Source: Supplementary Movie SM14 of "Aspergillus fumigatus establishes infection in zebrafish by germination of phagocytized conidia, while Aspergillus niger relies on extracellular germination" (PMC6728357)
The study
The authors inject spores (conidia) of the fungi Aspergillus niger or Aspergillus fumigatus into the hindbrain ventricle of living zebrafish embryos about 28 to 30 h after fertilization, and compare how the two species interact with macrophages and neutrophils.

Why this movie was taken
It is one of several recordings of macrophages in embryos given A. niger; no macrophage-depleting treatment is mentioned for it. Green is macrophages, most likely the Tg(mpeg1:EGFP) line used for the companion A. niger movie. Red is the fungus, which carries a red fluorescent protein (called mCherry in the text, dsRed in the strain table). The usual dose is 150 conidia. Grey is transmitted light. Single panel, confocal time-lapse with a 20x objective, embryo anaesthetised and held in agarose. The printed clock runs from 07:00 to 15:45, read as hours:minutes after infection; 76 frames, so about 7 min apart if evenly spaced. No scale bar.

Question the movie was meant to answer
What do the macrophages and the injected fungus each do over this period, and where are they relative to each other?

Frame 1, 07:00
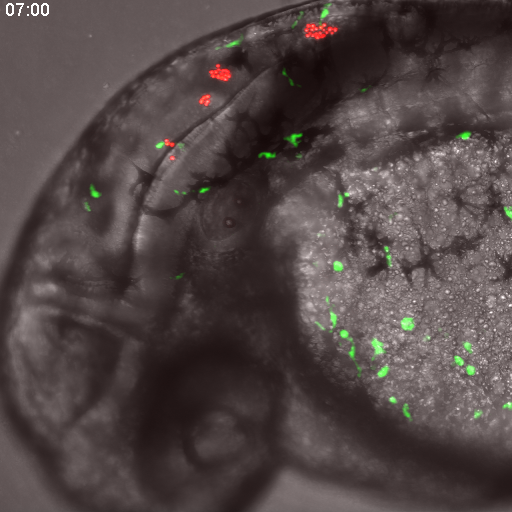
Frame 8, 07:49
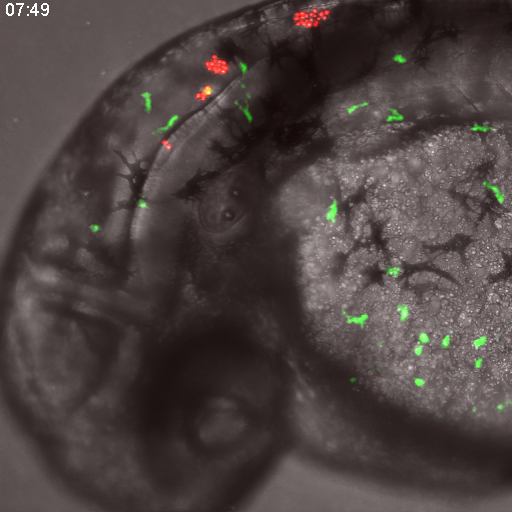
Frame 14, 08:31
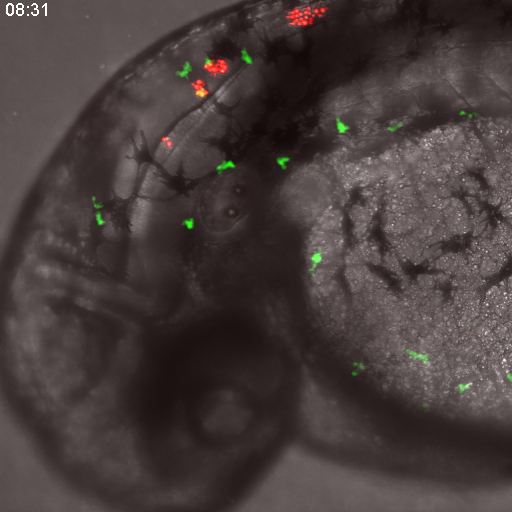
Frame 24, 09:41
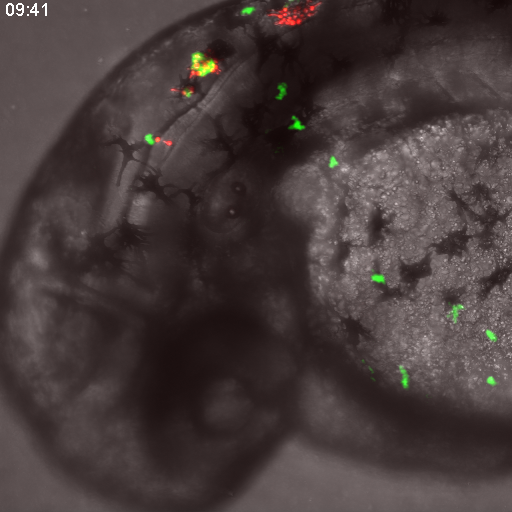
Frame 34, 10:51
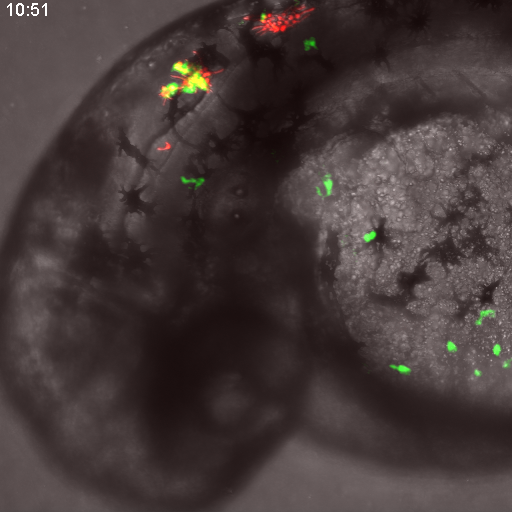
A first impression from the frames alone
A macrophage carries ungerminated A. niger conidia out of one group and delivers them to another. Seen: macrophage signal covers two front conidia at 07:07 to 07:14. By 07:21 the pair lies under macrophage signal at the small middle group, and the front group has lost about as much spore area as the middle group gained. Inference: spores are carried and then deposited at, or handed to a cell already at, another fungal site about an hour before germ tubes show. This fits neither containment nor simple escape, because carriage changes where hyphae later form. Known: macrophage-to-macrophage conidium transfer (shuttling) has been described for other fungi and Aspergillus-like infections, but the background does not mention spores being moved between clusters.

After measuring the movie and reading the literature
A macrophage carries fungal spores between spore clusters
In a living zebrafish embryo, a macrophage carried two ungerminated Aspergillus niger spores from one spore cluster to another within about half an hour, but the movie does not show whether it let go of them on arrival.

What could not be tested comes first: a flat projection cannot show whether the spores were inside the macrophage, or which of two overlapping macrophages held them after frame 4. 'Delivers' is therefore unproven: 0 of 2 tracked arrivals.

What is seen. One clear event, one embryo. Four conidia sit at the front of the hindbrain at 07:00. A macrophage covers two by 07:07, has moved off with them by 07:14, is beside the middle group at 07:21 and merges with its outline by 07:28. The pair keeps its area (37 px) and brightness (5227, 5143) over a 43-px step; the front loses 39 px as the middle gains 40. Two uncovered neighbours stay. This excludes drift and focus change. Summed red at the middle rises by only 3912 when the pair joins, so brightness is less well balanced than area.

What happens on arrival. A round carrier meets a wispy macrophage already there. In frame 5 a wispy cell without spores is away from the group, and a compact green patch remains over two to three conidia. I favour the carrier staying loaded at first (about 60%, inferred). Against it: the patch is at the far end from the pair's arrival, and at frame 18 green cover drops from 53 to 7 px while red area stays at 171 px, as it would if spores were left behind. Hand-over or release is a live alternative.

Other movies. 1 of 5 others opened shows carriage. In SM1, also A. niger, a front group moves under macrophage signal at frames 30-38, merges with the middle cluster's outline in frames 39-43 and is separate again at frame 44. Its area is not constant (92 to 176 to 116 px), so spores may mix on the way. SM15 is too dense. In macrophage-depleted SM10 the groups keep their arrangement by eye, but my automated measure still flagged 10 vanishings there and no green dependence in SM1, so it neither supports nor replaces the tracked cases.

Paper and literature. The authors note A. fumigatus conidia moving and clustering, presumably through unlabelled macrophages, and do not describe A. niger carriage (Figs 4 and 7). The nearest opened paper, PMC6746390, shows conidia passed between zebrafish phagocytes and drop-off with re-uptake.

Verdict. The carriage is real and seen in two embryos; phagocytes walking with their cargo is ordinary. New is direct sight of it for A. niger between spore groups before germination. Cause, release and any effect on where hyphae form are untested.

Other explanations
1. Drop-off or hand-over on arrival (frames 4-5): about 35%. For: two macrophages overlap there, one leaves without visible spores, and the left end, where the pair came in, is uncovered red in frame 5. Against: the leaver resembles the waiting cell. Later release near frame 18 is a separate possibility and cannot be excluded.
2. Focus change: under 3%. The pair is seen in transit with unchanged area and brightness.
3. Passive drift or flow with chance green overlap: under 3%. Two uncovered neighbours stay put.
4. Spores stuck outside the cell: about 15%, not testable in a projection; carriage still holds.
5. Drift, splice or display artefact: about 1%.

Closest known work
Nearest opened: PMC6746390 (passages): conidia of T. marneffei and A. fumigatus pass from neutrophils to macrophages in zebrafish; also drop-off by one phagocyte and re-uptake by another. Same: live conidia moved by phagocytes in zebrafish. Differs: donor is a neutrophil, fungus differs; no transfer is proven here.
PMC6728357 (source, opened): A. fumigatus conidia move and cluster, attributed to unlabelled macrophages. Left as new: direct sight of labelled macrophages moving A. niger conidia between groups, in two embryos.
PMC6091969 (passages; abstract): macrophage clusters around A. fumigatus spores; mentions spore transfer between macrophages as known. I found no hauling between clusters in the passages returned.
PMC5114448 (attempted, not available): lateral transfer during macrophage death; title only, via a check.
PMC6010348 and PMC10849972: abstract openings only, not opened.

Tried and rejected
Automated vanish-from-place rate: found the SM14 event but is not a usable comparison and partly goes against a macrophage-specific effect. It flagged 10 objects in macrophage-depleted SM10 (0.67 per blob-hour) and showed no green dependence in SM1 (1.10 green-positive, 1.21 green-negative) or the expected direction in MOESM7 (2.64 vs 3.79); only SM3 showed it (6.28 vs 1.02); SM15 gave one event, green-negative. Threshold flicker in dim or crowded groups is my inferred reason, not tested.
SM1 cargo is not conserved: 92 px at frame 30, 112 at frame 34, 176 at frame 35, 126 at frame 37, 116 at frame 44; the route passes another dim cluster and a small red object at (131,299) in frame 34 is no longer separate in frame 35, so mixing of spores there is possible.
Second SM14 candidate, frames 24-26: one front conidium moves (157,139), (150,141), (132,129), with green overlap 1, 13, 0 px; suggestive only, as the last position is green-free. It is still round while its neighbour has a germ tube.
Effect on hyphal position: not testable, the carried pair cannot be told from residents. MOESM7 is listed as ending at 10 h but its clock passes 17 h, so its label is uncertain.

